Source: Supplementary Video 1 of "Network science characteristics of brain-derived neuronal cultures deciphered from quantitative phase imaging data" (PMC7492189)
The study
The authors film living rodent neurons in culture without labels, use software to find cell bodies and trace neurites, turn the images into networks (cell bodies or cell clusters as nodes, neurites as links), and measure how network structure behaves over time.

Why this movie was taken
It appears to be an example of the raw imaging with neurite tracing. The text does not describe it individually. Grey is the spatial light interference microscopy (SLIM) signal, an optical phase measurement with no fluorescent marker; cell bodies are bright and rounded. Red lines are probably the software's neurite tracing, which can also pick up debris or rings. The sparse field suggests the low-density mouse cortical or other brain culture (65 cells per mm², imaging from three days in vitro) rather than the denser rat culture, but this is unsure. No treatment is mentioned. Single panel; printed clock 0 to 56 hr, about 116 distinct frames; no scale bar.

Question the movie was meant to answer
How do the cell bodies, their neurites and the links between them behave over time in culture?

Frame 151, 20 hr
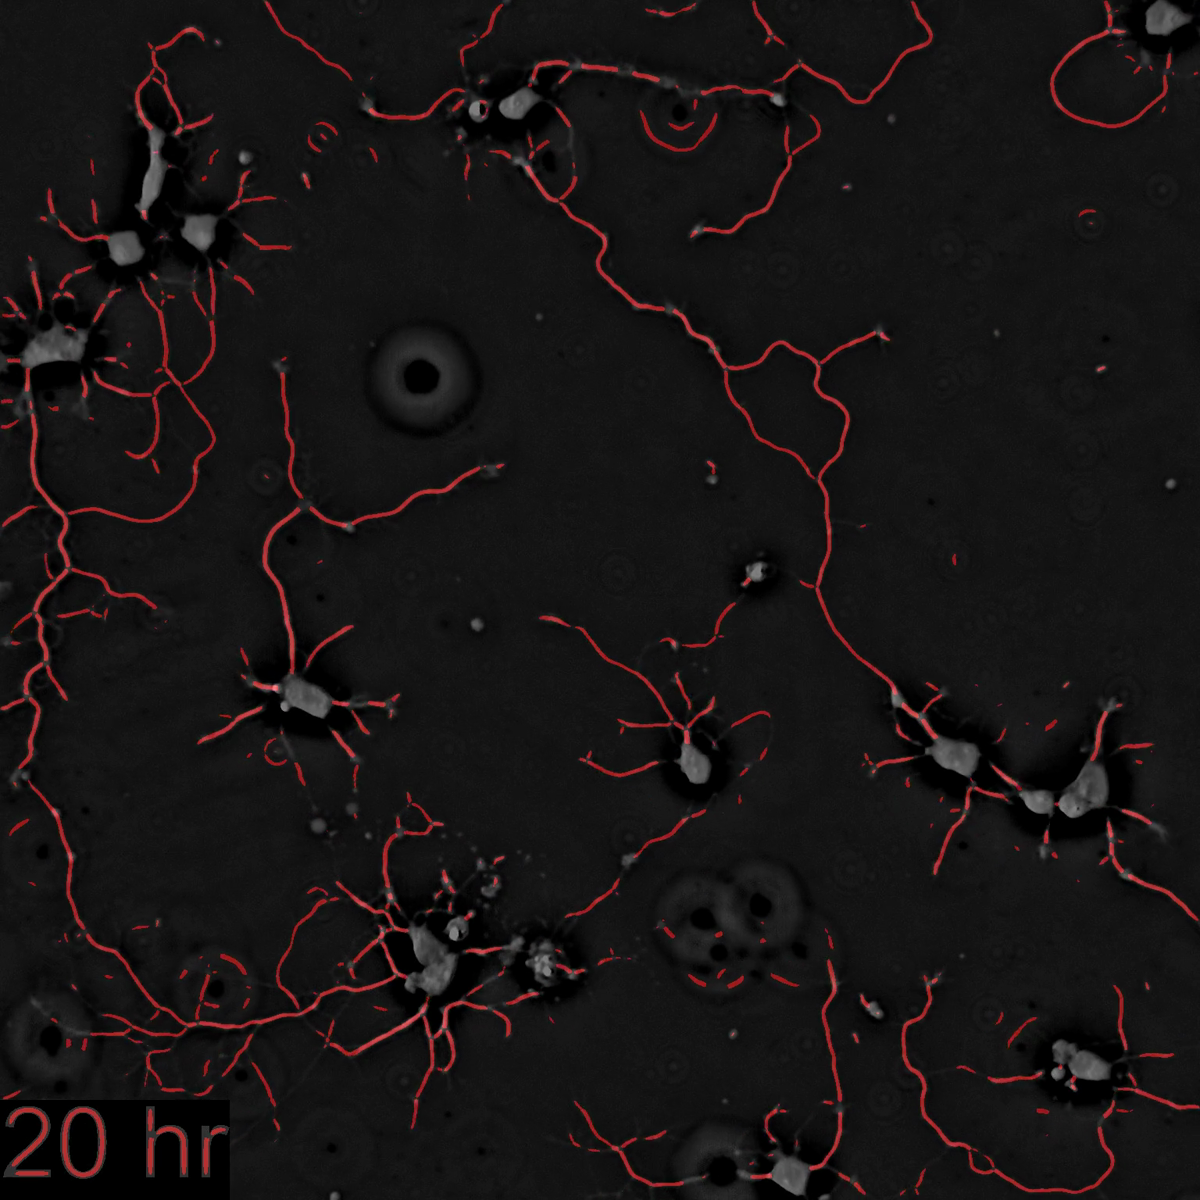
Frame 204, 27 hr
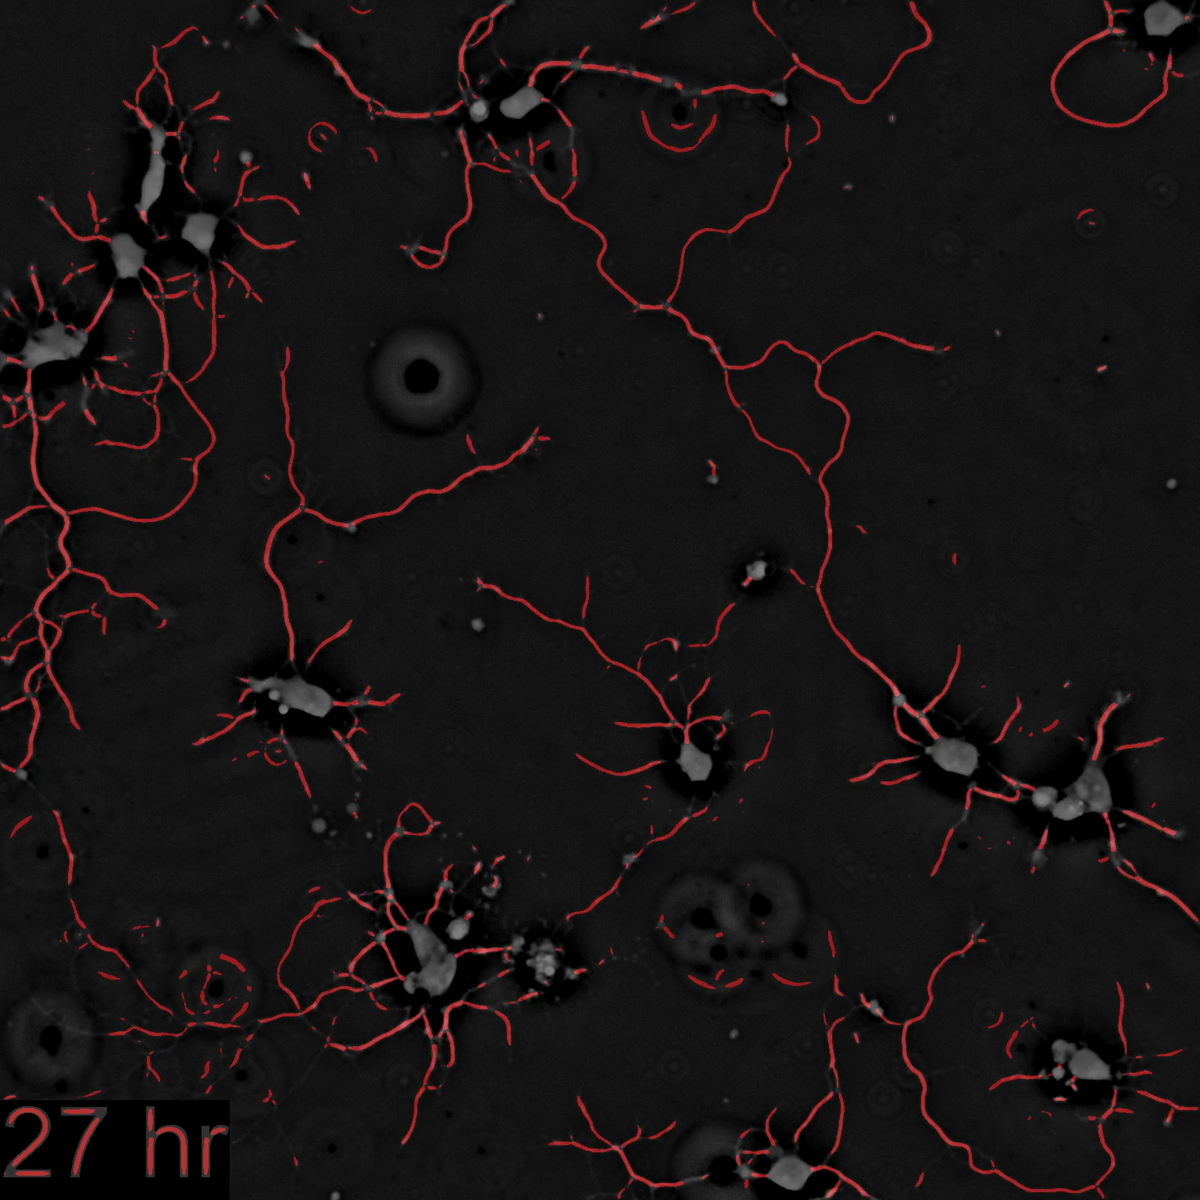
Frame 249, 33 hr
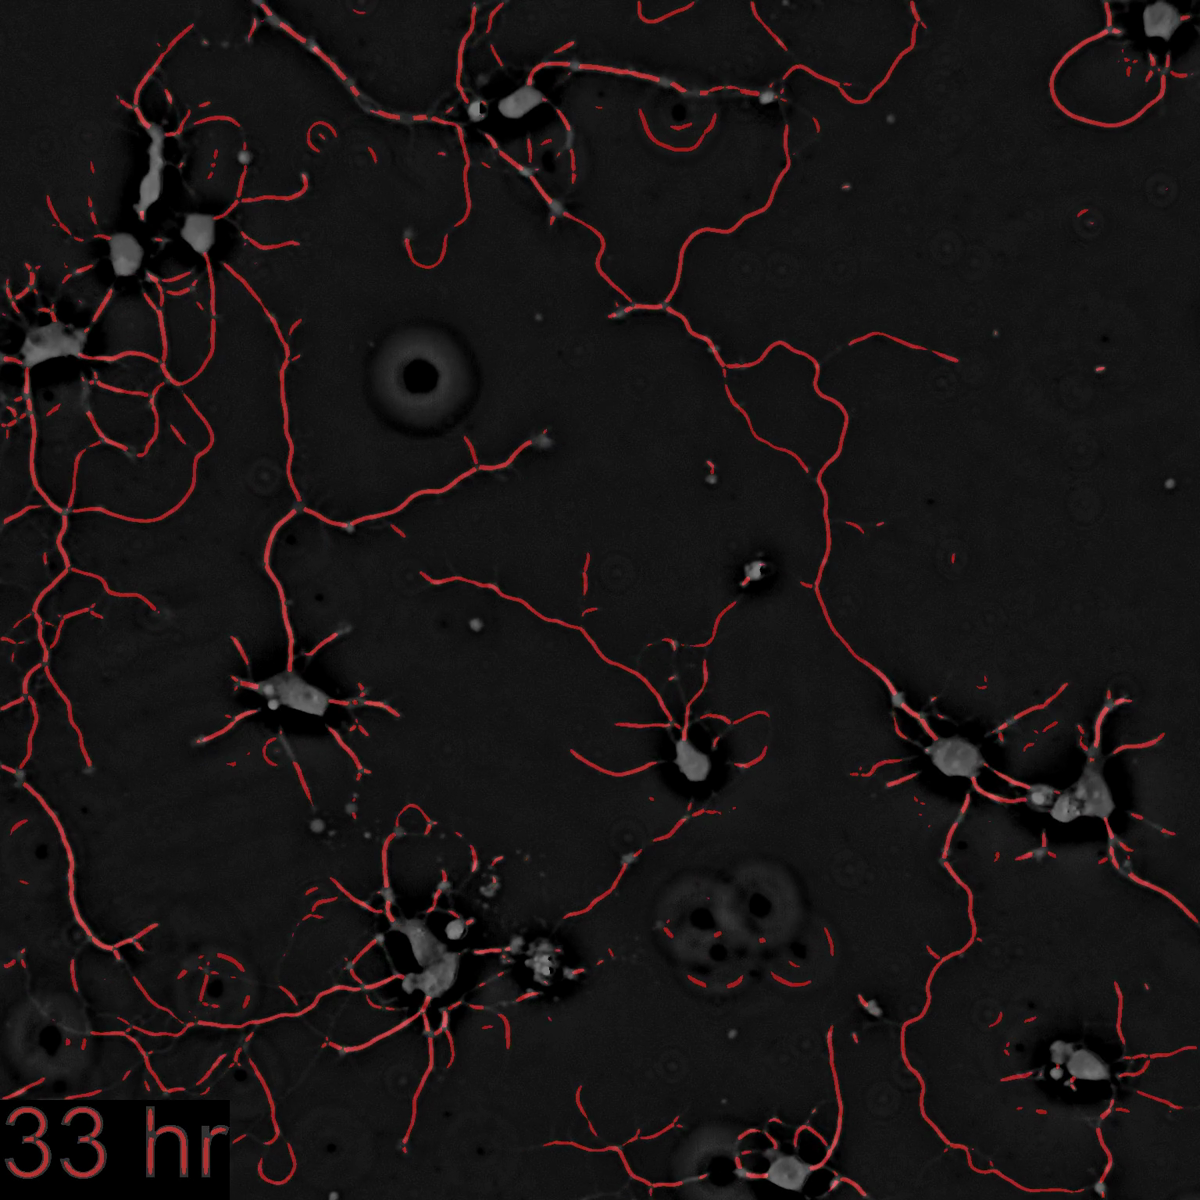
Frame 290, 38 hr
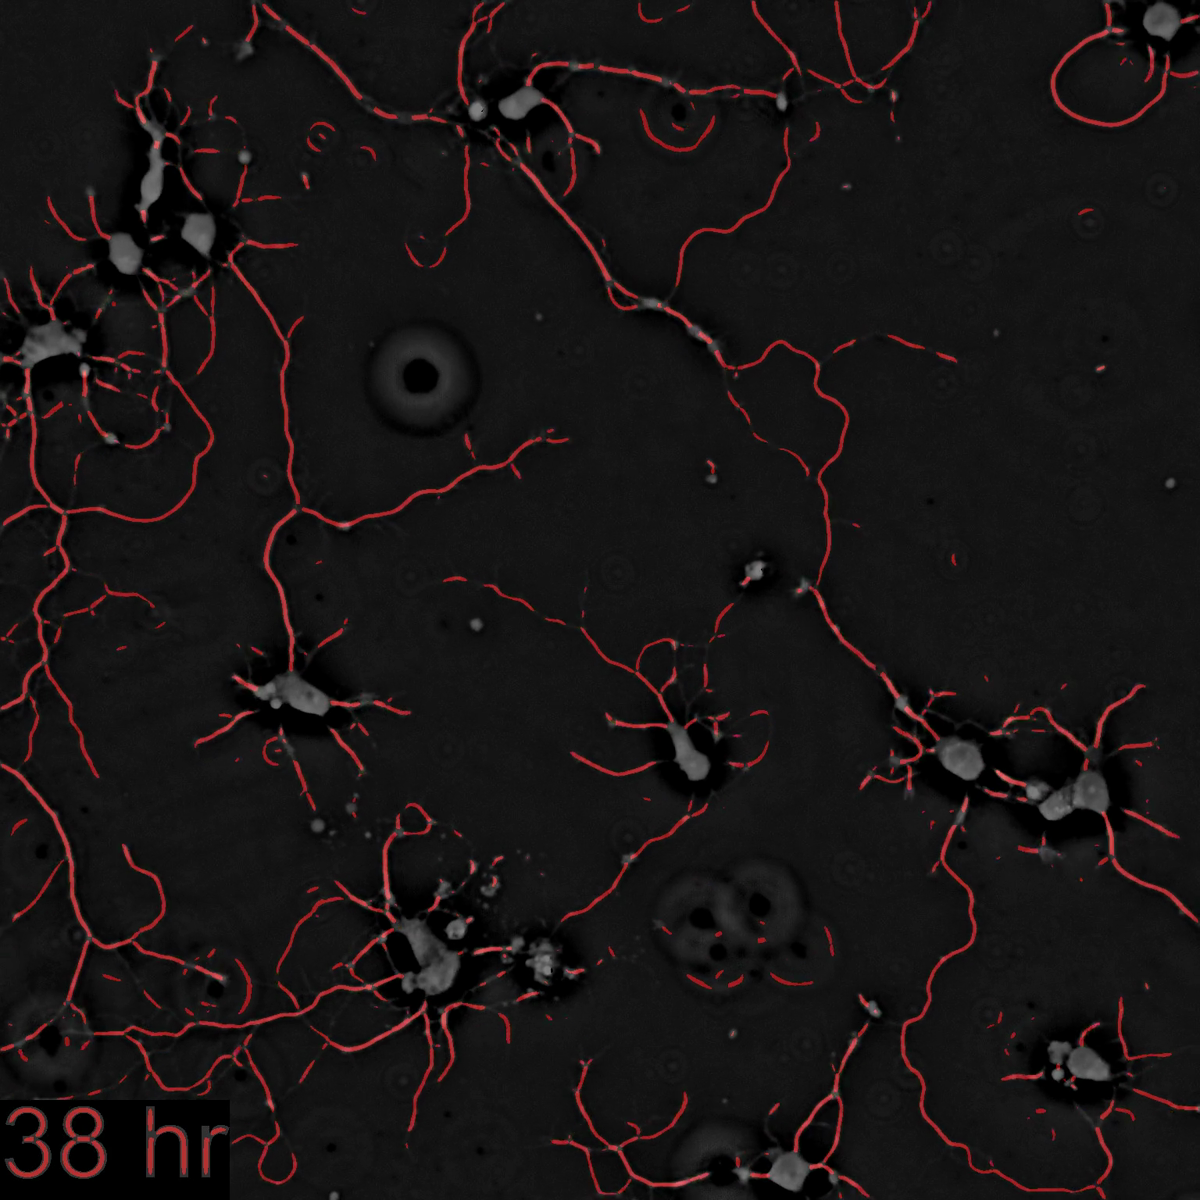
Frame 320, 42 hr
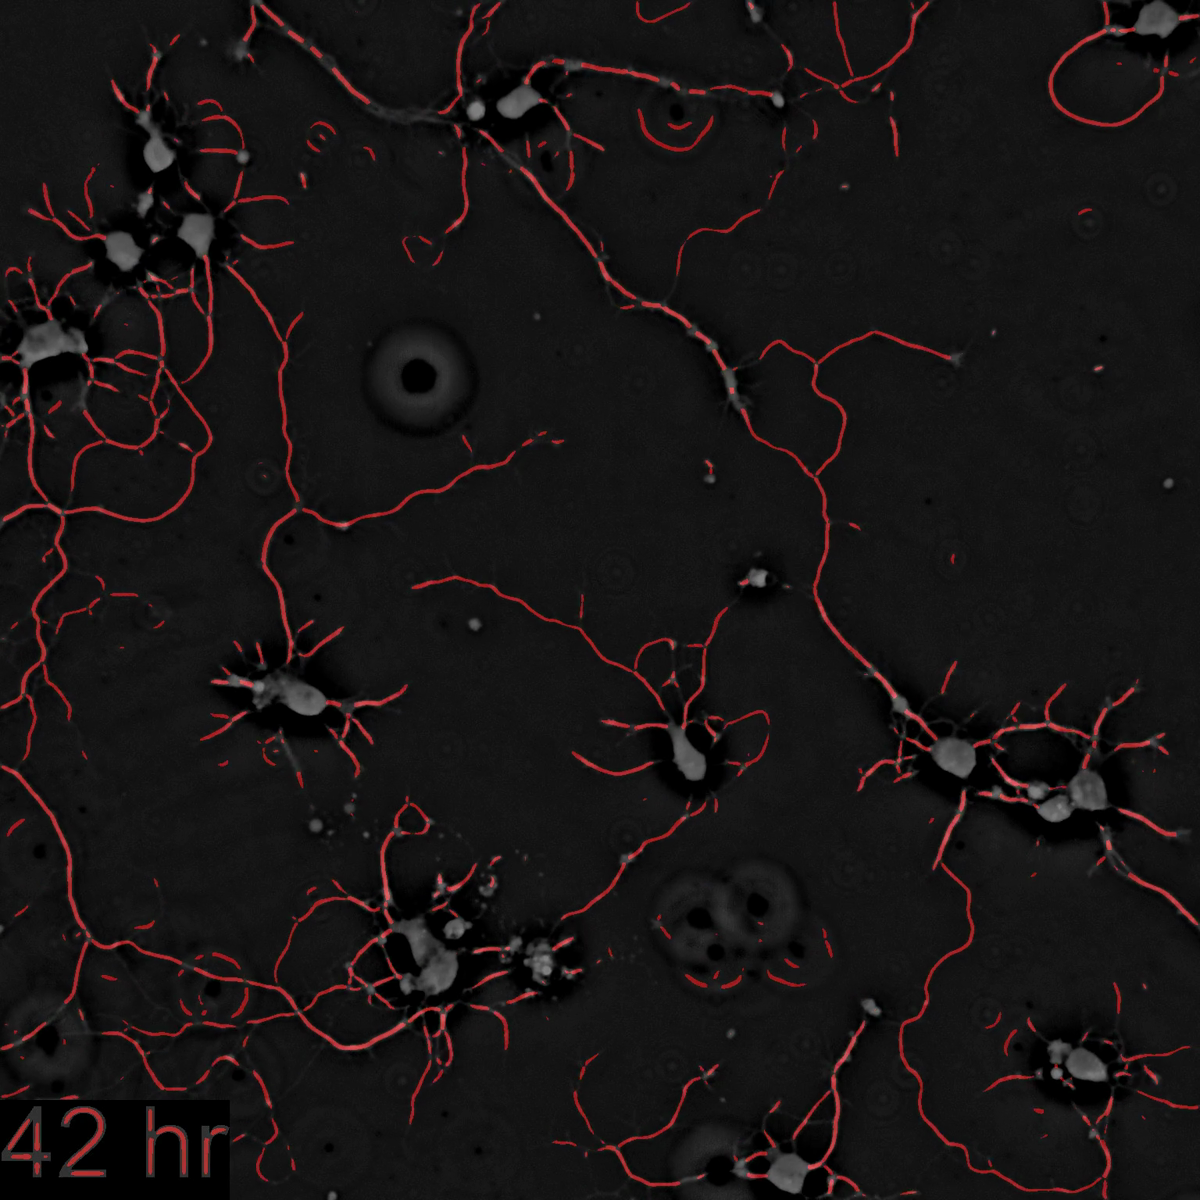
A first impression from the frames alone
A growth cone parks at a contact for about nine hours, then runs back along the partner's neurite to the partner's soma region. Seen: the survivor's branch climbs to meet the trunk's tip by about 20 hr. The trunk's cone stays there until about 29-30 hr while the climbing branch thins. The cone then moves down that branch, leaves a thicker shaft, forks by 33 hr, and one arm reaches the neurites close to the survivor's soma by about 40 hr. Established: growth cones can fasciculate along other axons, and reciprocal guidance between opposing axons has been proposed in vivo. Inference: the first contact lays a track that is used later in the reverse direction. The unexplained part is the delay: something may have to change first, such as adhesion maturing, the partner branch losing thickness or tension, or microtubules entering the parked cone. An actin wave inside one neurite fits poorly, because the movement is slow and runs against the direction in which that branch was built.

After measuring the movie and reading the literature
Nerve fibre retraces another's path after ten hours
In a film of cultured neurons, a thin fibre touches another, about ten hours pass, and a thicker fibre then runs quickly back along the thin one, but it may belong to a third branch from outside the picture, and only 2 of the 4 contacts followed did this.

What decides the reader's idea cannot be tested here: in unlabelled images half an hour apart, nobody can say whose growth cone leaves the contact, or why it left when it did.

What is seen is real. A thin branch of the lower cell climbs for about ten hours and meets the descending trunk's tip at 19.3-19.8 h. Nothing travels down it until 29.2 h. A cone then covers the same 195 px in about two hours, roughly five times faster than the branch was built. The new shaft lies on the old branch with a median offset of 1 px.

Three parts need correcting. The mover is probably not the trunk's parked cone. Another neurite joins the node from the left edge at 22.8-24.8 h, the bright node stays after launch, and the trunk's end withers while the left arm thickens. I put the left neurite at 65%; signal correlations do not settle it, and its source is off the picture. Next, the cone follows the branch only part way; the arm nearing the lower cell takes another route and moves past the soma. Last, the thinning before launch also affects neurites away from the contact.

I followed four lasting contacts in the field. Two gave a delayed reverse run: this one, and the central axon, which reached the top cell at about 17.5 h and was followed back by a thick process at about 32.5-40 h. Two gave none: a loop neurite on the trunk for about 40 h and a top-right branch for about 32 h. The latter also thinned to a thread. Neither contact nor thinning is therefore enough. The four were those I noticed, not a full census. The second movie could not test it.

An actin wave fits poorly, because published waves run from soma to tip and this leaves a lasting shaft. Zippering fits poorly because a cone leads.

The source paper's six figures plot networks, and none shows this event; nor do the text passages or supplement pages I read. Movement of growth cones along other axons is the standard view, and dependence on oppositely growing axons is supported in the forebrain. What remains is a pair of unlabelled events with waits of about 10 and 15 h. Their cause is untested. Sparse two-colour labelling and waiting times over many contacts would be the next step.

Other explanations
(a) The trunk's own cone parks and runs back (first reader). For: the node is the trunk's tip from frame 148 and pushes out short processes during the wait. Against: the node stays and the trunk's end withers after launch. About 0.3, including a variant where the trunk tip first grew left out of view.
(b) The survivor's branch re-thickens from its tip. For: identical track at first. Against: the cone leaves the branch, and the branch's base stays thin (0-1.6 at 30-39 h). About 0.05.
(c) Actin wave in one neurite. For: a cone-like swelling moves along a neurite. Against: published waves run from soma to tip at 2-3 um/min; this runs towards the partner's soma, leaves a lasting shaft and leaves the branch. Speed cannot decide, since no pixel size is given. About 0.03.
(d) Shaft zippering. For: two strands end up together. Against: zippering joins shafts without growth cones; here a cone leads. About 0.02.
(e) Tracing, focus or repeated-frame artefact. Against: grey cone and shaft persist over many distinct frames. For a part of it: some grey steps, such as near 40 h, may be focus. Under 0.02.
(f) Trigger: thinning of the first branch, adhesion maturing, tension or microtubules. Thinning precedes both reverse runs, but also occurred in a contact without a runner and in neurites away from the contact. The others are not measurable here. Untested as a cause.
These figures for (a) to (e) concern what the moving object is; (f) concerns timing.

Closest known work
Nearest opened: PMC3297629. Thalamic axons need descending cortical axons to cross into cortex. Same: use of axons growing the opposite way. Differs: population genetics in embryos, no single contact or timing.
PMC5478281 (opened, passages): states the common view that growth cones latch on to a neighbouring axon shaft and move along it; reports zippering of shafts without cones. Same: fasciculation in culture. Differs: olfactory explants, shaft zippering.
PMC5741660 (opened, passages): actin waves from soma to tip at 2-3 um/min. Differs: within one neurite.
PMC5296761 (listing only): dopaminergic neurites extend along striatal neurons in paired culture. PMC2278142 (listing only): time-lapse of zebrafish growth cones with positive axon-axon interactions.
Left as new: only the details of two unlabelled events, waits of about 10 and 15 h and, in one, a roughly fivefold faster return. My searches were few and limited to open literature.

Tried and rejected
- Thinning as a sufficient trigger: rejected. The top-right branch thinned after contact with no reverse runner by 56 h.
- Thinning as a local response to contact: not supported; other neurites faded too.
- Contact as sufficient: rejected. The loop neurite's contact lasted about 40 h without a thick runner.
- Repeated frames: only the 114 distinct images used.
- Red tracing as the signal: grey cones inspected directly; grey under the overlay recovered only approximately, so values are relative and not dry mass.
- Global dimming: upper trunk steady before launch while others dimmed.
- Ownership by signal correlation: 0.43 left arm, 0.35 trunk end, 0.69 another left branch; not decisive.
- Automatic front tracking of event 2 failed where the shaft cuts the axon's bends; timing is from the kymograph ends and frames.
- Micrometre speeds: no pixel size found.

